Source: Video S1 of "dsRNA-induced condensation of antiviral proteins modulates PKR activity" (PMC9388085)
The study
The authors transfect cultured human A549 lung carcinoma cells with poly(I:C), a synthetic double-stranded RNA (dsRNA), and follow the dsRNA-sensing kinase PKR and the translational response it controls. Active PKR phosphorylates eIF2α, which blocks translation initiation; stress granules, marked by G3BP1, are used as a live readout of that block.

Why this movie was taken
It belongs to a set of live recordings (Videos S1-S5) examining where in the cell the two proteins change after transfection. The file has no descriptive caption, so identification rests on the text and file order. The cells should be PKR/RNase L double-knockout A549 cells stably expressing mApple-PKR and GFP-G3BP1, transfected with 500 ng/mL poly(I:C). Green is taken to be GFP-G3BP1 and magenta mApple-PKR (colours not stated for this file). Single merged panel, 20 frames. The printed clock runs from 22.5 to 70.0 min, presumably after transfection, about 2.5 min per frame. The length of the white scale bar is not stated.

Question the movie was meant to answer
How do the distributions of PKR and G3BP1 change over time in each cell after dsRNA delivery, and how are any changes in the two related in time and space?

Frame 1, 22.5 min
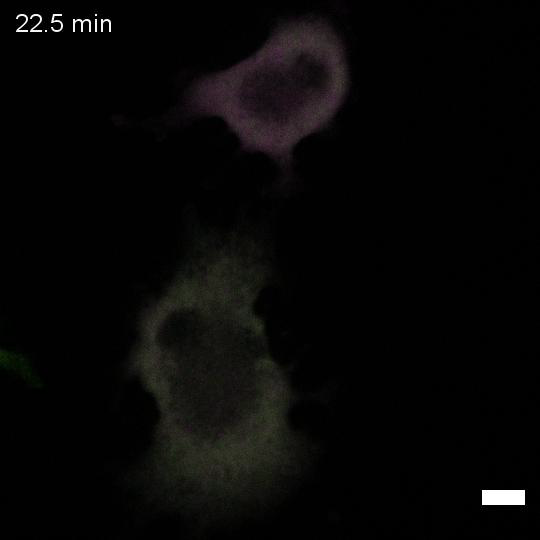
These are human lung carcinoma cells at an early stage of sensing viral-like RNA, and their alarm is not yet visible. PKR normally sits in the cytoplasm as an inactive monomer. Long dsRNA lets two or more PKR molecules bind side by side, dimerise and autophosphorylate; active PKR then phosphorylates eIF2α and starves initiation of its ternary complex. As ribosomes run off, exposed mRNA is known to condense with G3BP1 into stress granules. Because these cells should lack endogenous PKR and RNase L, the tagged kinase should supply the response, without RNase L destroying the mRNA that granules need.

At 22.5 min, both whole cells in view hold mApple-PKR and GFP-G3BP1 diffusely through the cytoplasm, with no convincing granules or PKR clusters. Both proteins are scarcest in a rounded body, probably the nucleus, and also sparse in a broad zone beside it that is probably packed with organelles. Translation is therefore probably not yet strongly blocked, although diffuse G3BP1 cannot exclude some eIF2α phosphorylation. The poly(I:C) is unlabelled, so whether it has reached the cytosol is unknown. The smaller, compact cell carries more PKR relative to G3BP1 than its larger, spread neighbour, and a cell cut off at the edge shows mainly G3BP1. Such differences in kinase dose could alter each cell's response timing.

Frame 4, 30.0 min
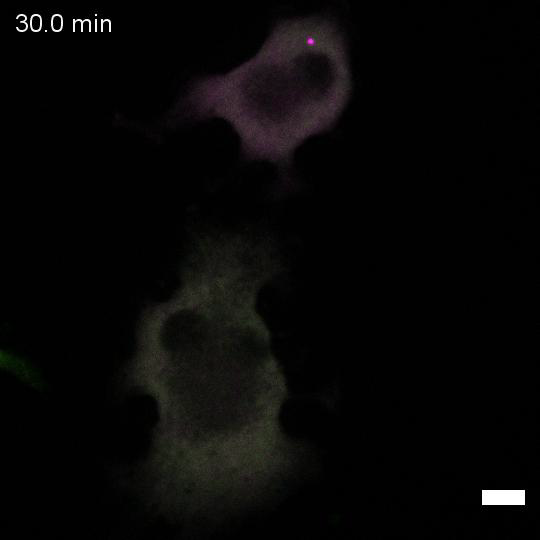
PKR has begun to gather at a single site in the compact cell, probably because dsRNA has just reached its cytosol. One small, intense mApple-PKR focus sits in the cytoplasm beside the nucleus, on the side away from the neighbouring cell. It was absent at 27.5 min, so it either assembled or came into the focal plane within one 2.5 min interval. A burst of poly(I:C) escaping an endosome could do this: each long duplex offers many binding sites, and bridged duplexes would concentrate the kinase and favour its dimerisation. A PKR aggregate or a bright vesicle cannot be excluded from one frame.

G3BP1 shows no matching enrichment, so the focus is not a conventional stress granule, and a strong translational block is not yet evident. Most PKR remains diffuse. The spread neighbour is unchanged; the cell with relatively more PKR has reacted first, though chance differences in dsRNA delivery could explain that equally well.

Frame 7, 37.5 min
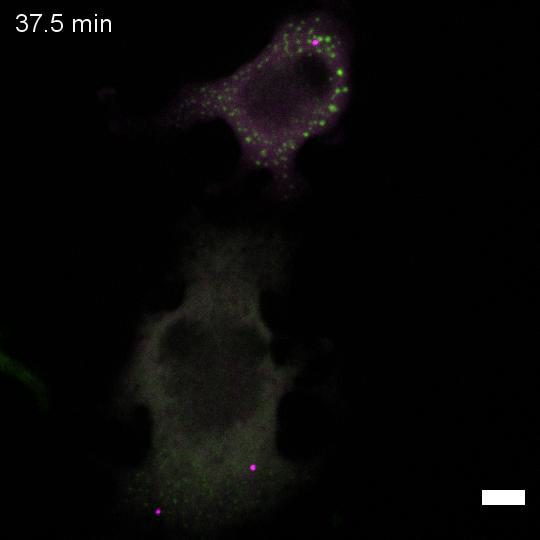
The compact cell has now gone from sensing dsRNA to a strong block in translation initiation, and the response started near its PKR focus. Faint G3BP1 granules appeared at 32.5 min around the focus and along the adjacent flank, then filled the cytoplasm, including the far process, by 35 min. By 37.5 min they are larger and diffuse G3BP1 has fallen by about a third, as expected if granules grow by recruiting the soluble pool. Most PKR stays diffuse and is not clearly enriched in them, although the compressed, merged image cannot exclude a weak enrichment.

The spread neighbour repeats this order at its end away from the compact cell: one PKR focus at 35 min, a second by 37.5 min, and fine granules only in that end so far. Repetition makes an inert aggregate less likely. Probably PKR activated at the foci, or the phospho-eIF2α it makes, spreads outward and inhibits eIF2B progressively farther away. Unseen dsRNA elsewhere could also contribute. Lower relative PKR has not prevented a response.

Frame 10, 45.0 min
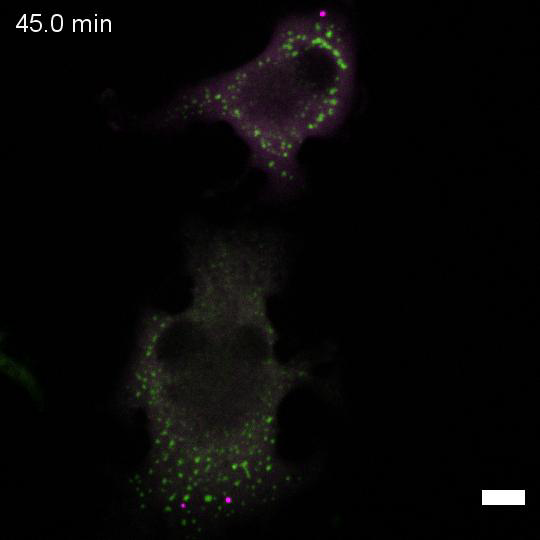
The spread cell's translational block has now travelled from the end holding its PKR foci across most of the cytoplasm. By 40 min granules are distinct throughout that end and the first fine ones are forming along the flanks. By 42.5 min they line the flanks and a few appear beyond the nuclear region, and by 45 min fine ones dot the opposite end. They remain largest near the foci, where they are oldest and where diffuse G3BP1 has fallen by about a quarter; at the opposite end it has not fallen. This ordered advance, over 5 to 7.5 min, strengthens the case for a signal spreading from the foci. In another cell type eIF2α is not recruited into PKR clusters (PMC9086502), so phosphorylation may happen around the foci or on PKR that has left them. Regional differences in mRNA or eIF2B could also contribute.

In the compact cell, granules have become fewer, larger and partly joined, gathering around the nuclear region. Elsewhere, stress granules fuse and move inward along microtubules (PMC3132543). Its PKR focus has instead shifted to the cell edge, and the neighbour's foci have also moved without obviously taking on G3BP1. The foci and granules are therefore probably separate assemblies, linked by signalling rather than shared composition.

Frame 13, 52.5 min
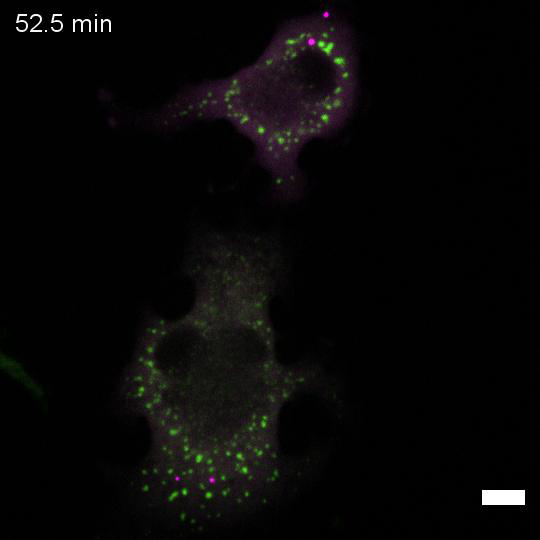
Both cells hold their translational block while their stress granules mature, and the compact cell gains a second PKR focus after its G3BP1 response is already established. This focus is faint among the granules beside the nuclear region at 47.5 min and intense by 50 min, while the first sits at the cell's very margin, farthest out at 47.5 min. The new focus probably reflects PKR gathering on another dsRNA cluster, although entry into the focal plane is possible. Even this close to granules it takes on no obvious G3BP1, which supports separate assemblies. No new wave of granules follows, perhaps because initiation is already strongly inhibited.

In the spread cell, a branched granule contracts by 47.5 min into a compact but still lobed body, and granules near the foci become fewer and larger, as expected of fusing, liquid-like condensates. The far end, opposite the foci, gains a few more granules, but they stay fine and its diffuse G3BP1 is undiminished, so the local block is probably weaker. The cell at the edge, with little visible PKR, remains granule-free.

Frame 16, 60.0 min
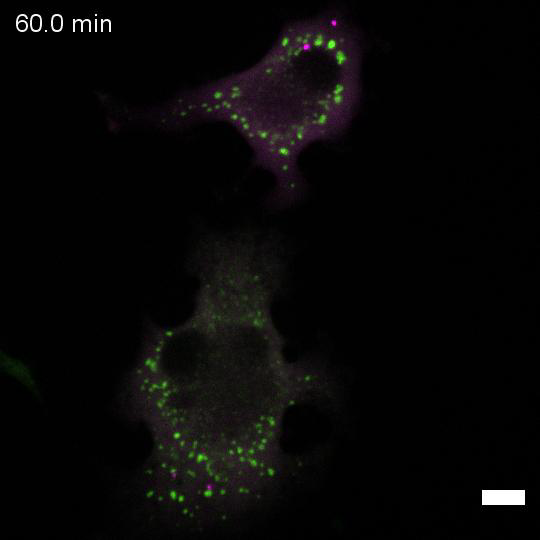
Both cells keep translation initiation blocked while the spread cell's PKR foci weaken, suggesting that the response can outlast its brightest kinase clusters. The smaller focus is bright at 55 min but faint from 57.5 min, and its larger partner loses about half its signal at 57.5 min and has not recovered by 60 min, while G3BP1 granules around them persist. The compact cell's two foci remain intense and diffuse PKR near the spread cell's foci holds steady, so general bleaching is a poor explanation. The clusters may be releasing PKR, perhaps because autophosphorylated kinase binds dsRNA less tightly, but drift out of the focal plane is equally possible. Phospho-eIF2α already made, or dispersed active PKR, could sustain the block.

Granules continue to coarsen slowly. In the compact cell they become fewer and rounder around the nuclear region. Its first PKR focus moves back inside the visible cytoplasm by 55 min, when its inner one abuts a granule; the inner focus then lies apart without having visibly merged. In the spread cell, granules gather along one flank of the nuclear region. The far end still has mostly small, dim ones, so the regional difference persists, whether from weaker inhibition or less local mRNA and G3BP1.

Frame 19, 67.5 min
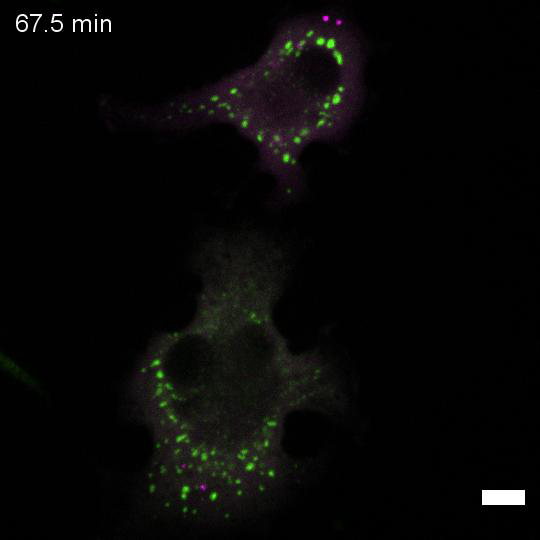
Both cells remain in translational arrest, and the compact cell probably moves its inner PKR focus from the granule-rich zone beside the nuclear region to the cell edge. At 62.5 min that focus still sits among granules, but by 65 min two foci lie side by side at the edge, one as bright as the inner focus had been, and they stay separate at 67.5 min. Motor-driven transport of PKR on dsRNA, perhaps still vesicle-associated, could do this, although loss of one focus and assembly of another is possible. The granules stay behind, further evidence that the assemblies are independent. The older edge focus has meanwhile dimmed to about two-thirds of its 45 min signal.

In the spread cell, both PKR foci persist but stay weak: the larger recovers only partly by 65 min, to little more than half its earlier brightness, and the smaller remains faint. PKR loss and focal drift both remain possible. Granules near the foci persist and line up along the nuclear flank. At the far end they become fewer, the clearest of those left lying close to the nuclear region, while diffuse G3BP1 there is unchanged. Local disassembly or inward movement could do this, though focus could contribute; weaker inhibition there is one reading.

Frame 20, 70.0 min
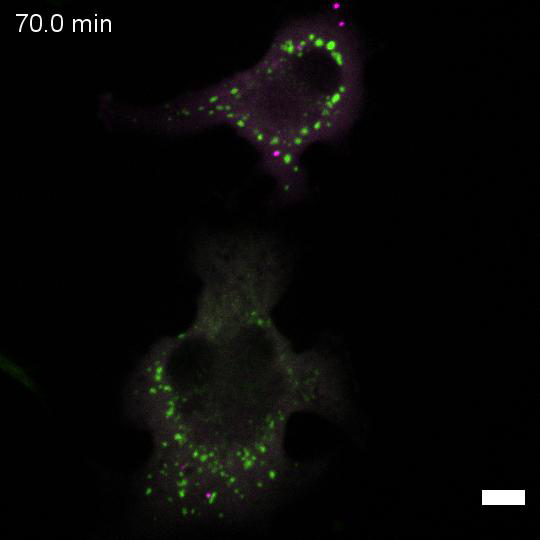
Both cells end the movie still arrested, and the compact cell gains a third intense PKR focus 40 min after its first. It appears in the short process across the nuclear region from the edge pair and was absent at 67.5 min. PKR may have found newly released dsRNA, or the focus entered the plane. It lies beside a granule without taking on obvious G3BP1. A weaker PKR signal also overlaps a small granule near where the inner focus had been, so partial mixing, or overlap in depth, cannot be excluded. Such sudden appearance keeps replacement a fair rival to transport for the 65 min move.

The edge foci have separated. The brighter one, probably the former inner focus, now lies beyond the visible cytoplasm, perhaps in a thin, dim protrusion, though expulsion is possible; the first focus is down to about half its 45 min signal. In the spread cell, the larger, still weakened PKR focus touches a granule but stays distinct, while the other is faint. Granules persist around it; the far end keeps mostly diffuse G3BP1. Overall, PKR foci precede and locally predict granule onset, but later move and weaken independently of granules, consistent with a diffusible signal linking them.

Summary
PKR detects long dsRNA in the cytoplasm. dsRNA-bound PKR is known to dimerise, autophosphorylate and phosphorylate eIF2α, which stops initiation; the mRNA released from ribosomes then condenses with G3BP1 into stress granules. At 22.5 min both whole cells hold the two proteins diffusely. The compact cell gathers PKR into one focus at 30 min; granules appear near it at 32.5 min and fill its cytoplasm by 35 min. The spread cell forms PKR foci at one end at 35 and 37.5 min; its granules start there at 37.5 min and reach the opposite end as fine dots by 42.5 to 45 min. Granules then become fewer and larger around the nuclear regions as diffuse G3BP1 dims, except at the spread cell's far end, where it does not. PKR foci move, and new ones appear in the compact cell at about 47.5 and 70 min, without obviously taking on G3BP1. The spread cell's foci lose half or more of their PKR signal from 57.5 min and the compact cell's first focus fades gradually, yet granules persist to 70 min, suggesting sustained arrest. Only the spread cell's far end largely loses them.

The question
The movie answers partly. The order is clear in both responding cells: PKR concentrates in one or a few foci, and G3BP1 granules follow within about 2.5 min, first near the foci and then farther away. Other recordings of the set show the same order and place, with lags of roughly 2.5 to 10 min. The two assemblies remain largely distinct, even when touching, and most PKR stays diffuse; PKR clusters also exclude G3BP1 in another cell type (PMC9086502). This fits a diffusible signal, probably phospho-eIF2α or released active PKR. However, two cells cannot establish cause, dsRNA and kinase activity are unlabelled, foci could enter from another focal plane, and diffuse PKR might also be active. Whether PKR clustering promotes or limits signalling is disputed (PMC11234502).

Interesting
First, the spread cell's granules take 5 to 7.5 min to cross it after they first appear, whereas the compact cell's fill it within about one 2.5 min interval. The front may reflect phospho-eIF2α production and a threshold for eIF2B inhibition, set partly by PKR dose or cell size. The advance is clear, its cause uncertain. Test it by varying PKR level, with ISRIB to raise the threshold.

Second, the spread cell's far end loses most of its fine granules between 60 and 70 min while those near the foci persist. Local phosphatase activity could restore initiation there, or granules could move inward or out of focus. My confidence is moderate. Volumetric imaging with a local translation reporter, with and without GADD34 or CReP inhibition, would separate these.

Third, PKR foci weaken at different rates, and two collect at the compact cell's edge, one lying beyond the visible cytoplasm at 70 min. They might release PKR, leave the focal plane, ride vesicles, enter a protrusion or be expelled. Confidence in mechanism is low. Labelled poly(I:C), photobleaching of single foci, membrane and endosome markers, and nocodazole would help.

